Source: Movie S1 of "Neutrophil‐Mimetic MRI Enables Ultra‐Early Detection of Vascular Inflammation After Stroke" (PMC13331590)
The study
The authors make iron oxide microparticles (MPIO, about 1.08 µm across) carrying antibodies against E-selectin, an endothelial adhesion molecule, and test them as MRI contrast probes in mouse models of brain inflammation and ischemic stroke, and on cultured cells.

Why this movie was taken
It is part of an in vitro test under flow. bEnd.3 mouse brain endothelial cells, grown in a collagen-coated Ibidi channel slide, were treated with murine TNF-α (100 ng/mL, 18 h) to induce E-selectin. Anti-E-selectin MPIOs (25 µg/mL iron) were injected and one-way flow applied at 4 dyn/cm² for 5 min. Companion movies use control IgG particles and/or unstimulated cells. Single brightfield panel, 20x objective, with no fluorescent marker; one image every 5 s, printed clock 00:00 to 05:00 (min:s). Scale bar 20 µm.

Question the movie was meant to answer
How do anti-E-selectin particles behave over TNF-α-treated endothelial cells under flow, and does this change over the 5 min?

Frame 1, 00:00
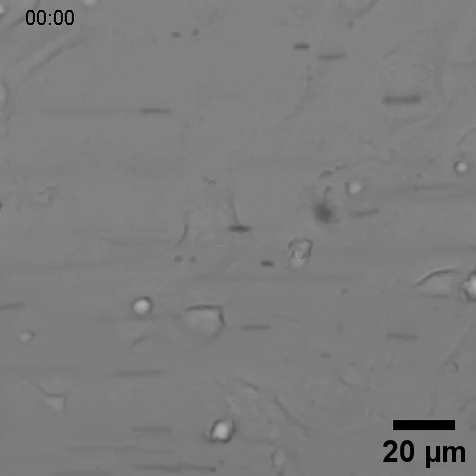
The cultured brain endothelial cells stand in for an inflamed vessel wall. In endothelium generally, TNF-α acts through NF-κB to put E-selectin on the luminal surface, where its fast, reversible bonds with leukocyte glycans slow passing cells into rolling. Here the antibody-coated MPIOs replace the leukocyte. Each bead can make many longer-lived antibody bonds, so it may arrest rather than roll if enough E-selectin is within reach. Drag at 4 dyn/cm² opposes this, and a bead must come close to the membrane before it can bind. The movie tests whether capture outpaces that drag; E-selectin itself is unlabelled and must be inferred.

At 00:00 most identifiable beads are still being carried by the flow. They smear into parallel dark streaks, roughly 5–12 µm long, several times a bead's diameter, because they move during the exposure. Shorter streaks probably mark slower beads near the cells, or ones already braked by bonds; faint, long streaks are probably faster beads higher in the channel. A few compact dark dots could be beads already held or cell granules, and only persistence will tell. The spread cells show only as faint borders, while the bright round bodies are probably rounded or loosely attached cells and debris.

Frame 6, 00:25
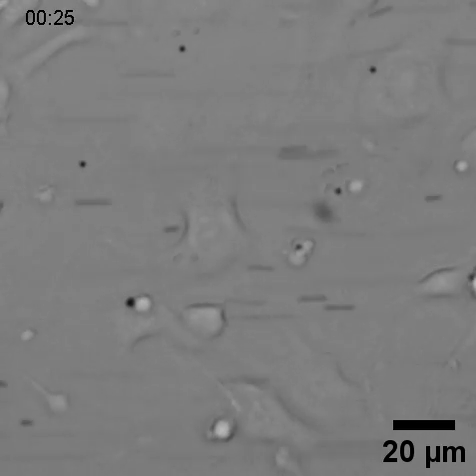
The TNF-α-treated endothelium has begun capturing MPIOs, and most of the capture looks like firm arrest. Two compact beads appear over the spread cells by 00:05 and a third by 00:10, and all three hold their positions through 00:25 while streaking neighbours pass. Staying put under drag fits several antibody–E-selectin bonds per bead, though the bonds are inferred. A brief rolling phase could be missed between the 5 s frames.

Beads also lodge on two of the bright bodies, by 00:10 and 00:15. The first, possibly a small cluster, shifts about 3 µm to the body's side between 00:15 and 00:25, suggesting a looser or partly released attachment. Such bodies may trap beads nonspecifically, so they are weaker evidence for E-selectin. Another compact bead, new at 00:25, still has to prove persistent.

The paired pale dots from 00:00 persist but stay fainter than captured beads, so they are probably cell granules. Many beads still pass, so capture is selective or limited by contact.

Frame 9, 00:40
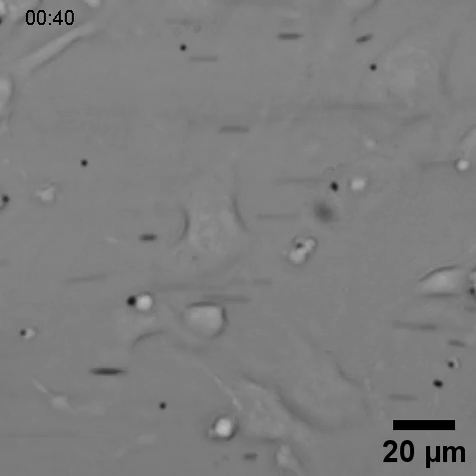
The TNF-α-treated endothelium keeps adding beads faster than drag strips them off. The first three arrested MPIOs remain in place through 00:40, now held for 30 s or more, which fits multivalent binding that rarely breaks on this timescale.

The bead left unproven at 00:25 is indeed captured, but it shifts by 1–1.5 µm before 00:30, then stops. That is probably a short roll or pivot as weak early bonds give way to more secure ones. By 00:35 it looks larger and darker, so a second bead has probably joined it. An elongated, doublet-like deposit also appears at 00:35 and stays; it may have arrived as an aggregate or formed by sequential capture.

A single bead over the spread cells at 00:40 is too new to call arrested. Beads beside two bright bodies, held since 00:30 and 00:35, may reflect nonspecific trapping. Streaking beads still pass, so supply continues and most passing beads probably never make productive contact with the membrane.

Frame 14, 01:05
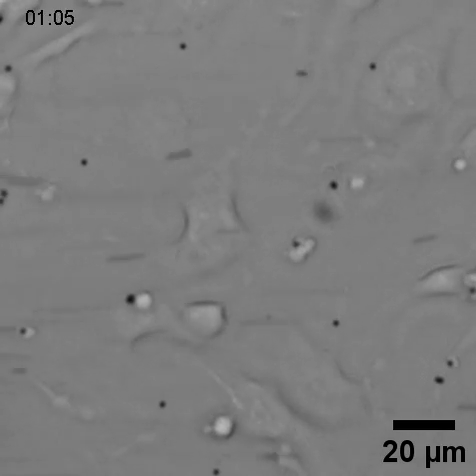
The TNF-α-treated endothelium is now mainly retaining what it has caught: every arrested MPIO is still held at 01:05, including the single bead left unproven at 00:40. The earliest have resisted drag for about a minute. With many antibody bonds per bead, one can break and re-form while others carry the load, so detachment should be rare; that mechanism remains inferred.

Capture over the spread cells is slower and less certain. Several slow, dark, short-streaked or compact beads appear at 00:50, 00:55 and 01:00, but each is gone 5 s later. They were probably travelling near the membrane or held too briefly by a few bonds, so proximity alone does not guarantee arrest.

At 01:05 new compact beads appear over the spread cells, and another lies beside an already held bead; all must still prove persistent. Fewer passing streaks than at 00:40 may mean a thinner bead supply, though numbers fluctuate, so the slowdown need not mean E-selectin is becoming saturated.

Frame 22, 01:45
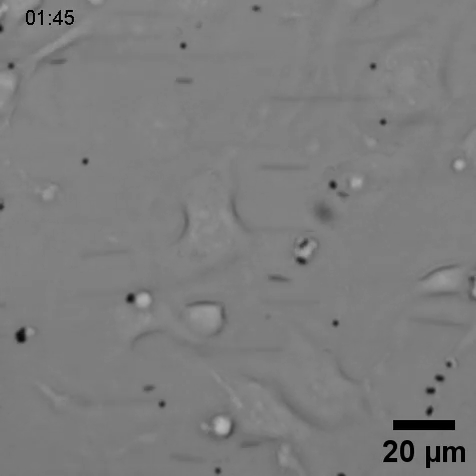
The TNF-α-treated endothelium keeps its arrested MPIOs and resumes capture. The isolated beads new over the spread cells at 01:05 are all still present, so they are confirmed as arrested. The pair at the edge of the field closes up by 01:15 and creeps partly out of view, so its second bead cannot be confirmed. A single bead joins at 01:25 and holds for 20 s.

Capture is most concentrated beside the earlier doublet-like deposit. Two deposits appear there at 01:10; one stays and looks larger from 01:15, while the other is already gone by then, probably because too few bonds formed. Another arrives by 01:30 and stays, leaving a row spaced about 5–7 µm and oblique to flow. The row continues the line of a faint cell process, so an edge or E-selectin-rich membrane may favour contact. Held beads deflecting flow could also contribute, and the unlabelled E-selectin cannot decide.

More MPIOs gather on one bright body by 01:25, and a multi-bead clump appears beside another only at 01:45; both may be nonspecific or bead-to-bead clumping. Continued capture argues against saturation so far.

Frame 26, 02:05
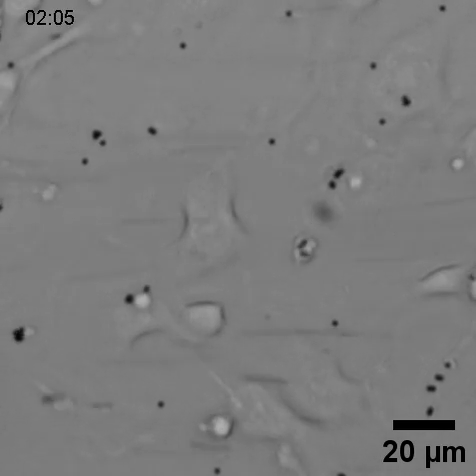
The TNF-α-treated endothelium captures MPIOs faster again, arguing further against E-selectin saturation. Six new deposits over the spread cells persist to 02:05: three appear by 01:50, a doublet-like one beside an already held bead by 01:55, and two more by 02:00, though these last two have been held for only 5 s. The earlier captures over the spread cells also stay put, so loads accumulate rather than turn over.

Several deposits already look multi-bead when first seen, so they probably arrived as small aggregates, which can spread drag over more antibody bonds. Others grow in place: one enlarges by 02:05 and another gains a neighbour. Local E-selectin-rich membrane, flow disturbed by held beads, or bead-to-bead sticking could each explain this.

Capture remains selective, since compact beads seen at 02:00 are gone by 02:05. The clump beside one bright body persists, while another body's bead deposit thins or rearranges, consistent with less secure attachment there.

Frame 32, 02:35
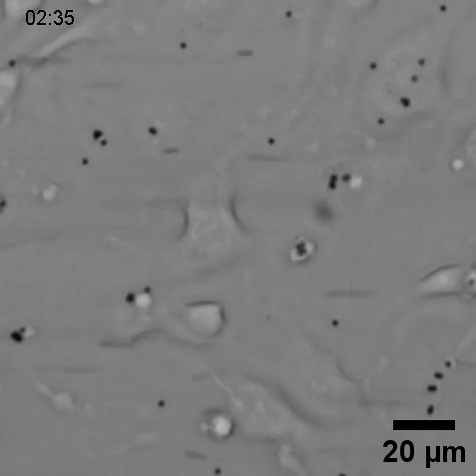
The TNF-α-treated endothelium is again mostly retaining MPIOs: every deposit held over the spread cells at 02:05 is still there at 02:35, which confirms the two captured by 02:00. Capture slows for about 25 s. Compact or short-streaked beads at 02:10, 02:15 and 02:30 pass within one frame, so many still fail to secure enough bonds.

Capture then resumes on one spread cell already holding three deposits near its nucleus. One bead arrives by 02:30 and holds to 02:35; a second, about 6 µm away, is too new to call arrested. This cell may carry more E-selectin, or its raised nuclear region may bring beads into contact, but chance is possible with so few events.

Held clusters can still rearrange. Beside a small bright body, the outer bead of a three-bead group probably swings about 3 µm toward the body after 02:30, although loss and replacement between frames would look similar. The larger clump elongates by 02:10, then stays put, suggesting it settled into a more stable attachment.

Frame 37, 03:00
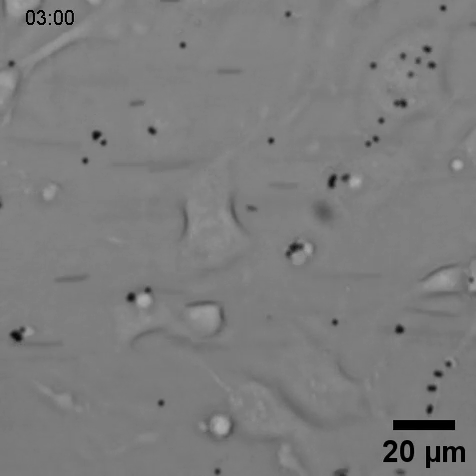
The TNF-α-treated endothelium captures MPIOs quickly again, mostly on the cell already favoured at 02:35. That cell's last unproven bead holds, and five more deposits arrive there and stay: one by 02:40, two by 02:45, one by 02:50 and one by 02:55. Three lie near the nucleus and two, close together, near the cell's lower margin. Such repeated capture makes chance less likely. E-selectin induction varies between neighbouring cultured endothelial cells, as shown for LPS on human umbilical vein cells (PMC6543489), but the raised nuclear region or flow disturbed by held beads could contribute.

Elsewhere only one clear new deposit, probably multi-bead, arrives by 02:50 and stays; other beads over the spread cells remain held.

Arrest is not perfectly rigid: several beads near the favoured cell's nucleus creep about 1–1.5 µm. One also moves partly across the flow, so membrane or cell movement may add to bond slippage. Its multi-bead deposit, about three beads by its darkness, spreads into two lobes by 02:45 without darkening further, so the beads already held have rearranged rather than gained a partner. On one bright body, the cluster slides to the side, again suggesting looser attachment.

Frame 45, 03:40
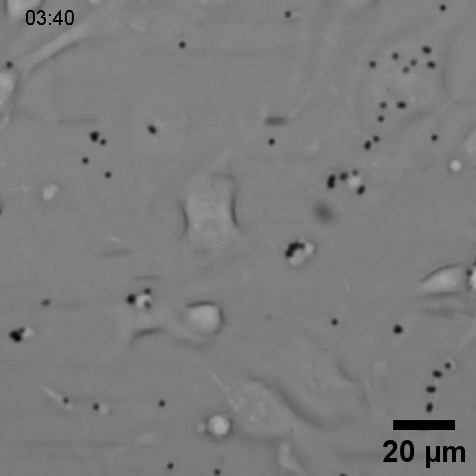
The TNF-α-treated endothelium keeps accumulating MPIOs, but capture is now spread across the monolayer. Single beads arrest near the older left-hand group by 03:10, near the lower edge by 03:15 and below the favoured cell by 03:35. One of that cell's lower beads doubles in darkness by 03:35, so it has probably gained a partner, but no clear new bead arrives near its nucleus. Its earlier advantage may therefore have been partly chance, or its best sites may be filling.

Beads already held there creep further. Several near the nucleus move about 1.5–2.5 µm, mostly along the flow axis, while neighbours barely shift. The two-lobed deposit separates by 03:25 into a single bead and a remaining pair, judging by darkness. The single bead slides roughly 3–4 µm, slowing as it goes, while the pair stays nearly put. Bonds probably break and re-form under drag, though membrane movement could contribute; any bead-to-bead contact gave way while both parts kept their hold on the cell.

Two bright bodies gain beads, and two beads lodge along a slender process or cell remnant by 03:20 and 03:30; these may be nonspecific. A compact bead at 03:40 remains unproven.

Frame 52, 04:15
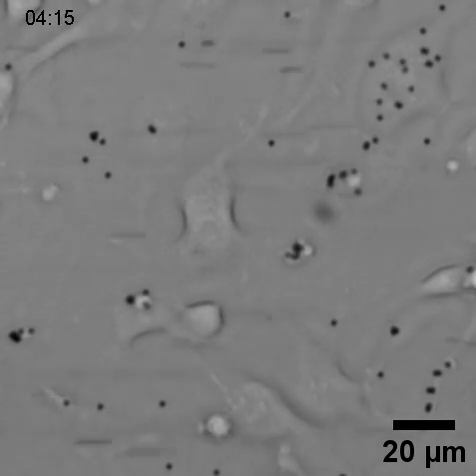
The TNF-α-treated endothelium resumes capture mainly on the favoured cell, weakening the earlier suggestion that its best sites were filling. Beads arrest above its nuclear groups by 03:45, beside the older group by 03:50 and between the two groups by 04:00; another at 04:15 is unproven. Elsewhere, only one clear new bead holds, from 04:05, left of the oblique row, while the unproven bead of 03:40 is gone by 03:45.

Capture there is not immediately rigid. The 04:00 arrival creeps about 5 µm in 15 s, fastest at first, as if accumulating bonds slow a rolling bead. Two older beads move about 3 µm the same way while close neighbours barely shift, and the single bead held below the cell also creeps 2–3 µm before settling. Such uneven creep fits bond turnover under drag, probably downstream, better than whole-cell movement, though local membrane flow remains possible.

On bright bodies, one arc of beads regroups by 04:00, and another body's lower doublet apparently loses a bead by 04:10, again suggesting looser attachment. No clear bead loss occurs over the spread cells.

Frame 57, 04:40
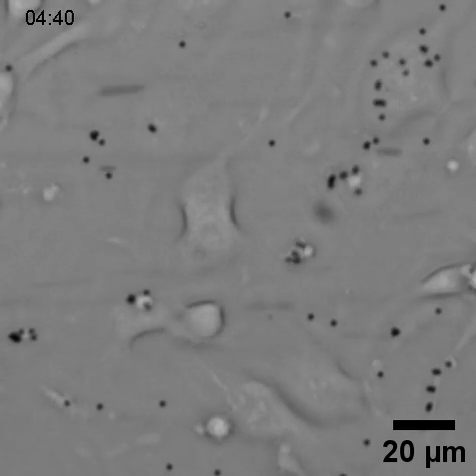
The TNF-α-treated endothelium still holds every MPIO over the spread cells, but on the favoured cell some beads are tethered rather than fixed. The bead left unproven at 04:15 stays on that cell and travels about 10 µm in 15 s, speeding up to roughly 1 µm/s before it meets the nearly stationary 04:00 arrival by 04:30 and stops. Below it, the pair left behind by the split at 03:25 creeps, pauses, then advances about 4 µm in all, as one unit, to rejoin the single bead that had slid away from it by 04:35. This stop-and-go motion fits rolling as antibody–E-selectin bonds break and re-form, and shows that the steady slowing seen at 04:15 is not general. Both stop at beads that barely move, so contact or sticking probably finishes the arrest, and grouped beads here need not have arrived as aggregates.

Single beads arrest near the centre by 04:20 and near the lower edge by 04:30, so capture continues slowly elsewhere; one at 04:40 is unproven. On bright bodies, one clump loosens from 04:35, another cluster gains or rearranges a bead, and the right-hand body apparently loses one, again suggesting weaker attachment.

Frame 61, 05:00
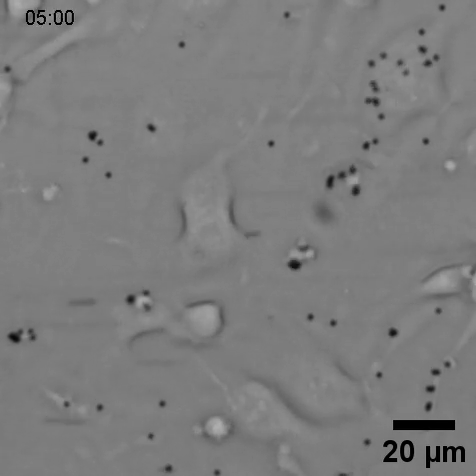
The TNF-α-treated endothelium ends the run still accumulating MPIOs, with no clear loss over the spread cells. The bead left unproven at 04:40 remains held, and one new bead arrests near the lower edge by 04:45 and stays. Another there looks paired only at 05:00, so that gain is unproven.

On the favoured cell, bead contact did not finish arrest, as I suggested at 04:40. The reunited three-bead group compacts by 04:45, then a bead protrudes about 2 µm along the flow axis by 05:00; the pair above also changes shape. Both groups keep creeping meanwhile, by about 2 µm and 1 µm, in the direction of the earlier rolling. The three-bead group ends no darker than when it formed, so a further bead is unlikely, and turnover of antibody–E-selectin bonds under drag is the probable cause.

On bright bodies, the loosened clump repacks by 04:50 and another gains a bead by 04:55.

Streaks still pass, so capture shows no clear endpoint within 5 min. Most beads stop firmly and a minority creep or roll; proving E-selectin dependence needs the IgG and unstimulated controls.

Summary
TNF-α-treated endothelium here stands in for inflamed vessel wall. E-selectin on its surface should offer the MPIO antibodies several bonds at once, enough to resist drag. At 00:00 nearly all beads pass as streaks. Firm arrest begins by 00:05. Outside the bright round bodies, arrivals that stay number about 9 by 01:05, 22 by 02:35, 31 by 03:40 and 40 by 05:00, roughly 7–9 per minute, so average capture changes little despite short lulls and bursts. Passing streaks thin after the first minute and then stay fairly steady.

Most captured beads stay fixed, the earliest for nearly five minutes. I saw no clear loss of a persistent deposit there, although one at the field edge creeps out of view; the deposit lost beside the oblique row was seen only at 01:10. Many other beads appear near the surface for a single frame without holding. One region, probably a single cell, goes from one deposit at 01:05 to about 15 at 05:00. There a minority of beads creep or roll, up to 10 µm in 15 s between 04:15 and 04:30. One three-bead deposit there splits by 03:25 and reunites by 04:35. Beads on bright bodies rearrange more, suggesting looser, perhaps nonspecific, attachment.

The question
The movie answers the behavioural question clearly. Anti-E-selectin MPIOs arrest on the treated culture within seconds, mostly stay, and accumulate throughout; 00:00, 01:05, 02:35, 03:40 and 05:00 show this. What changes is mainly the load, with no plateau by 05:00. Visible creeping on the favoured cell becomes conspicuous after 03:00.

Brightfield cannot show that E-selectin holds the beads, but the companion movies, with similar numbers of passing streaks, make it likely. No IgG bead stays for 15 s over the spread cells, with or without TNF-α. Anti-E-selectin beads on unstimulated cells hold at only five sites, the first at about 01:55. Capture therefore needs the antibody and is greatly raised by TNF-α; the few beads on unstimulated cells may mark basal E-selectin or antibody stickiness. IgG beads do lodge on one bright body in the TNF-α movie, so capture on such bodies is probably nonspecific at least in part. Each condition is one field, without replicates. Many beads lie where cell borders are too faint to exclude exposed collagen, a caution my "spread cells" wording understated, and brief rolling between 5 s frames would be missed.

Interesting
First, capture differs between cells. The favoured region holds about 15 deposits at 05:00, while the distinct central cell holds none that I can see. Uneven E-selectin induction is plausible, since LPS-treated umbilical vein cells split into E-selectin-positive and -negative groups (PMC6543489), but cell height or local flow could matter. I am confident of the pattern, less so of the cause. Staining E-selectin after the run and mapping cell height would test it.

Second, neighbouring beads on the favoured cell behave differently: some roll or creep several micrometres while others barely move. Patchy E-selectin, differing antibody loads or membrane movement could explain this. I am fairly sure of the movement, unsure of its mechanism. Faster imaging, stopping or reversing flow and varying antibody density would separate these.

Third, beads gather near held beads, as in the oblique row by 01:30. Flow disturbance, an E-selectin-rich edge or bead-to-bead sticking are possible; confidence is low because events are few. Spatial statistics, E-selectin staining and inert pre-attached beads could distinguish them.

